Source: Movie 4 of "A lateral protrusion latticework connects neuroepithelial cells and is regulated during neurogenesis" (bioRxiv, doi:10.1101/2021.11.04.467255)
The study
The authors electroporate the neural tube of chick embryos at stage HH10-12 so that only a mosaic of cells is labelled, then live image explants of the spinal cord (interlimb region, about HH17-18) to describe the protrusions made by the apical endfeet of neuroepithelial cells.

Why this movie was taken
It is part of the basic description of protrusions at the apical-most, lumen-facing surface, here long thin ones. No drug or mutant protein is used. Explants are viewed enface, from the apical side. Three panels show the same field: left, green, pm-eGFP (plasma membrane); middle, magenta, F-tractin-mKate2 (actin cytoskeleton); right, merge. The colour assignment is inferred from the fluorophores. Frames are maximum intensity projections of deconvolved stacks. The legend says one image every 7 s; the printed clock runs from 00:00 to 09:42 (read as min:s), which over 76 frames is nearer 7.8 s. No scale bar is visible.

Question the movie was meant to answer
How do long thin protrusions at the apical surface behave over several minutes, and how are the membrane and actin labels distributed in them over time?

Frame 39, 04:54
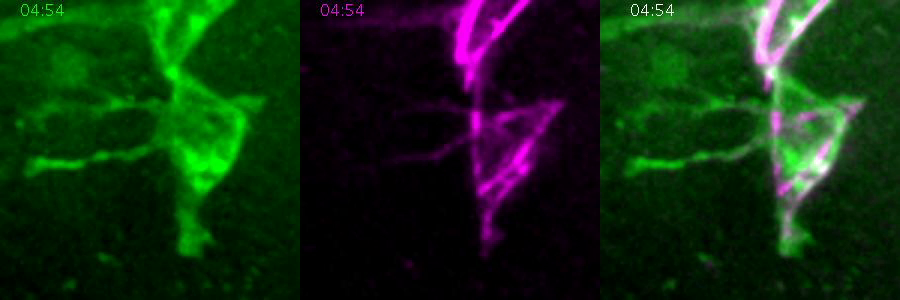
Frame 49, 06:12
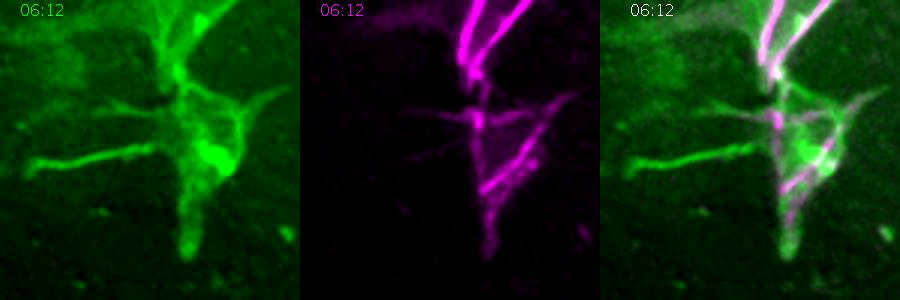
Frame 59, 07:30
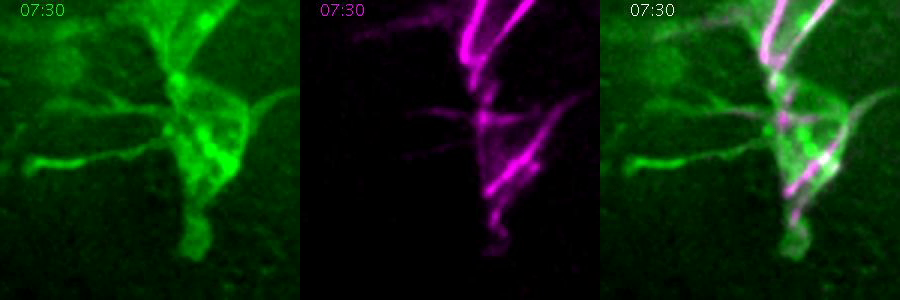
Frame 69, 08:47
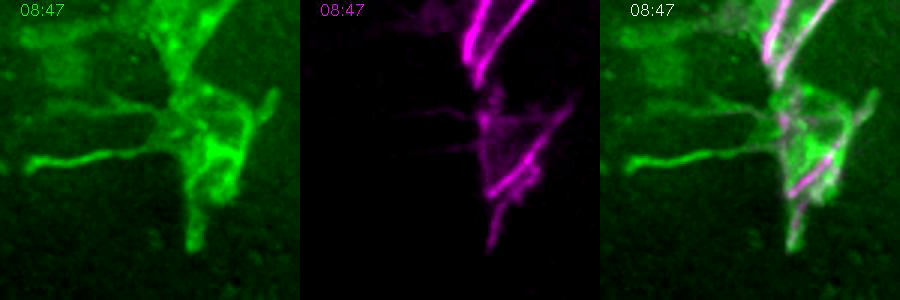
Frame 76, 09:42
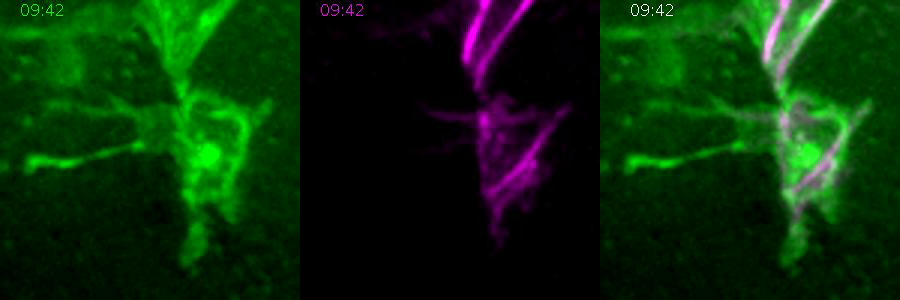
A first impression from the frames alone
The distal membrane stretch exports packets repeatedly yet stays bright and refills the shaft. The shaft has a sharp thick-to-thin transition that moves. It shows a bright distal stretch with an isolated bead at 04:23 to 04:54, is bright almost along its whole length by 06:04 to 06:20, is bright only distally by 07:22 to 07:45, and extends toward the cell again by 08:16. Packets leave cellward but the tip neither shortens nor visibly dims. The membrane budget is therefore unexplained: either supply reaches the tip unseen, the distal part is a folded or flattened reservoir, or membrane is taken up from a surface the tip touches. The last two are guesses.

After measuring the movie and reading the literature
Filopodium's bright membrane stretch sheds packets, then refills
On one long protrusion of one chick neural tube cell, a bright stretch grew toward the cell and broke up three times, shedding membrane packets that moved cellward, while the outer half of the protrusion did not lastingly dim.

What could not be tested comes first. This is one protrusion of one cell, no other movie opened (0 of 5) shows a comparable luminal filopodium, and where the refilling membrane comes from cannot be learned without bleaching or photoactivation.

Long luminal protrusions of the chick neural tube carry membrane 'particles' toward the cell. The authors report this, arrow the first two packets of this very protrusion in Fig. 2C and measure 20-90 nm/s. The question is what happens to the outer part they leave behind.

A kymograph shows two brightness levels, about 1020 and 370 units. The outer stretch is always bright. Its edge rests near x=80, about midway, advances toward the cell, then collapses. Three collapses (frames 33-35, 50-60, 69-71) and two refills are seen; 3 of 3 collapses leave a packet that later moves cellward. Distal signal falls in 0 of 3: it stays near 33-37k while the proximal part swings between 35k and 77k. The first reader's refuting result, distal signal falling with each packet, was therefore not obtained.

Several measurements weaken the picture. The third collapse loses only 7k in total, because the tip side brightens. Beads hold only about 60-75% of the signal lost. Distal signal shifts slightly, up 1.7-3.3k at collapses and down 2.2k in one refill. Between frames 29 and 30 luminal structures brighten in one step, most likely a z shift, so brightness cannot be compared across it. One of five reference structures shows a significant sharpness correlation with the mid-shaft (rho 0.42). Yet the thin stretch is narrower, not blurrier (7.1 against 8.1 px), and no reference structure's brightness follows the cycle, so focus is an unlikely cause.

'Unexplained budget' is too strong. What leaves appears to be the cellward extension of the bright segment. Refilling needs label to enter the shaft, and a lipid-anchored GFP should diffuse 4.5 µm in tens of seconds (general knowledge), so supply from the cell is possible; distal brightness would then report shape, a wider or coiled tube. This is inference. A second strand lying along the first is not excluded, since a fork appears in frames 47-53. Uptake from an unlabelled neighbour cannot give eGFP, and a spent reservoir is contradicted by the steady distal signal.

Nearest opened papers: the source itself (packets and speeds) and PMC8960877 (twisting, coiling filopodia in cultured cells). Left as new, in one protrusion, is the bright segment that advances, breaks into packets and refills. It does not test the authors' endocytosis reading. Kymographs of their other recorded cells, and bleaching the distal half, would decide.

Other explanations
Doubled strand: hairpin or second filopodium along the first, about 20%. For: near-uniform plateau at 2.5-3 times the thin level, sharp end, elbow/fork at x about 130 in f47-53. Against: beads pinch off and travel alone; no second tip resolved. Not excluded.
Supply at the tip from lumen or a touched surface, about 10%. For: tip hook (x=24-45) brightens from 12.5k to 23-25k over f30-76, including around collapse 3. Against: mostly a slow rise that focus drift would also give; an unlabelled neighbour cannot supply eGFP.
Finite folded distal reservoir being spent, about 5%. For: 2.2k distal fall in refill 2. Against: no fall at any of 3 departures; refills bring 20-30k.
Focus or z effect on the cycle, about 10%. For: a real z step exists at f30; sharpness of the neighbouring cell correlates with mid-shaft brightness (rho 0.42, p=0.003), that of the upper filopodium weakly (rho 0.27, p=0.07). Against: thin stretch is narrower, not blurrier; mean brightness of five other structures varies only 2-7% and does not follow the mid-shaft (all p>0.16); sharpness of the other three does not follow either (p>0.09); packets travel.
Bleaching, display scaling, repeated frames, about 2%: flat background, steady frame differences.

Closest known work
Nearest opened: PMC8995095 (passages), same movie: packets and speeds known; left as new are the two levels, the edge that advances and collapses, the refill and the flat distal signal, in one protrusion.
PMC8960877 (opened, passages): filopodia and pulled tethers twist, buckle and coil; tracer bead moves cellward at 150 ± 131 nm/s. Same: a possible reason for extra membrane per length and cellward motion. Differs: actin-labelled cultured cells; no membrane budget or refilling segment in passages read.
PMC11789279 (opened, key words only): spinal cord progenitor protrusions; 'retrograde' and 'particle' gave no match.
PMC7018976 (abstract only): model of beaded membrane nanotubes; theory, no cellward cycling.
PMC6997949, PMC11257967 (search openings only): cytoneme and nanotube reviews; nothing of this kind seen. Sanders 2013 (limb filopodia, cited by the source) was not found or read. The search covered openly licensed papers only.

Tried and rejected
Distal dimming with each packet: not found in 3 of 3. Focus as cause of thick/thin: disfavoured, not fully excluded (one significant sharpness correlation). Saturation and green bleaching: not enough to matter. Whole-movie rise of shaft brightness as membrane gain: rejected, mostly one step at frame 30. Actin following the edge: untestable, magenta falls five-fold. Distal-proximal anticorrelation (rho -0.59, p=1e-5, frames 30-76): on its face it would suggest exchange between the two parts, but it is a shared trend; it vanishes after detrending (rho -0.06) or with first differences (0.02). Edge movements before frame 30 exist (x=71-117) but contrast is too low to use.

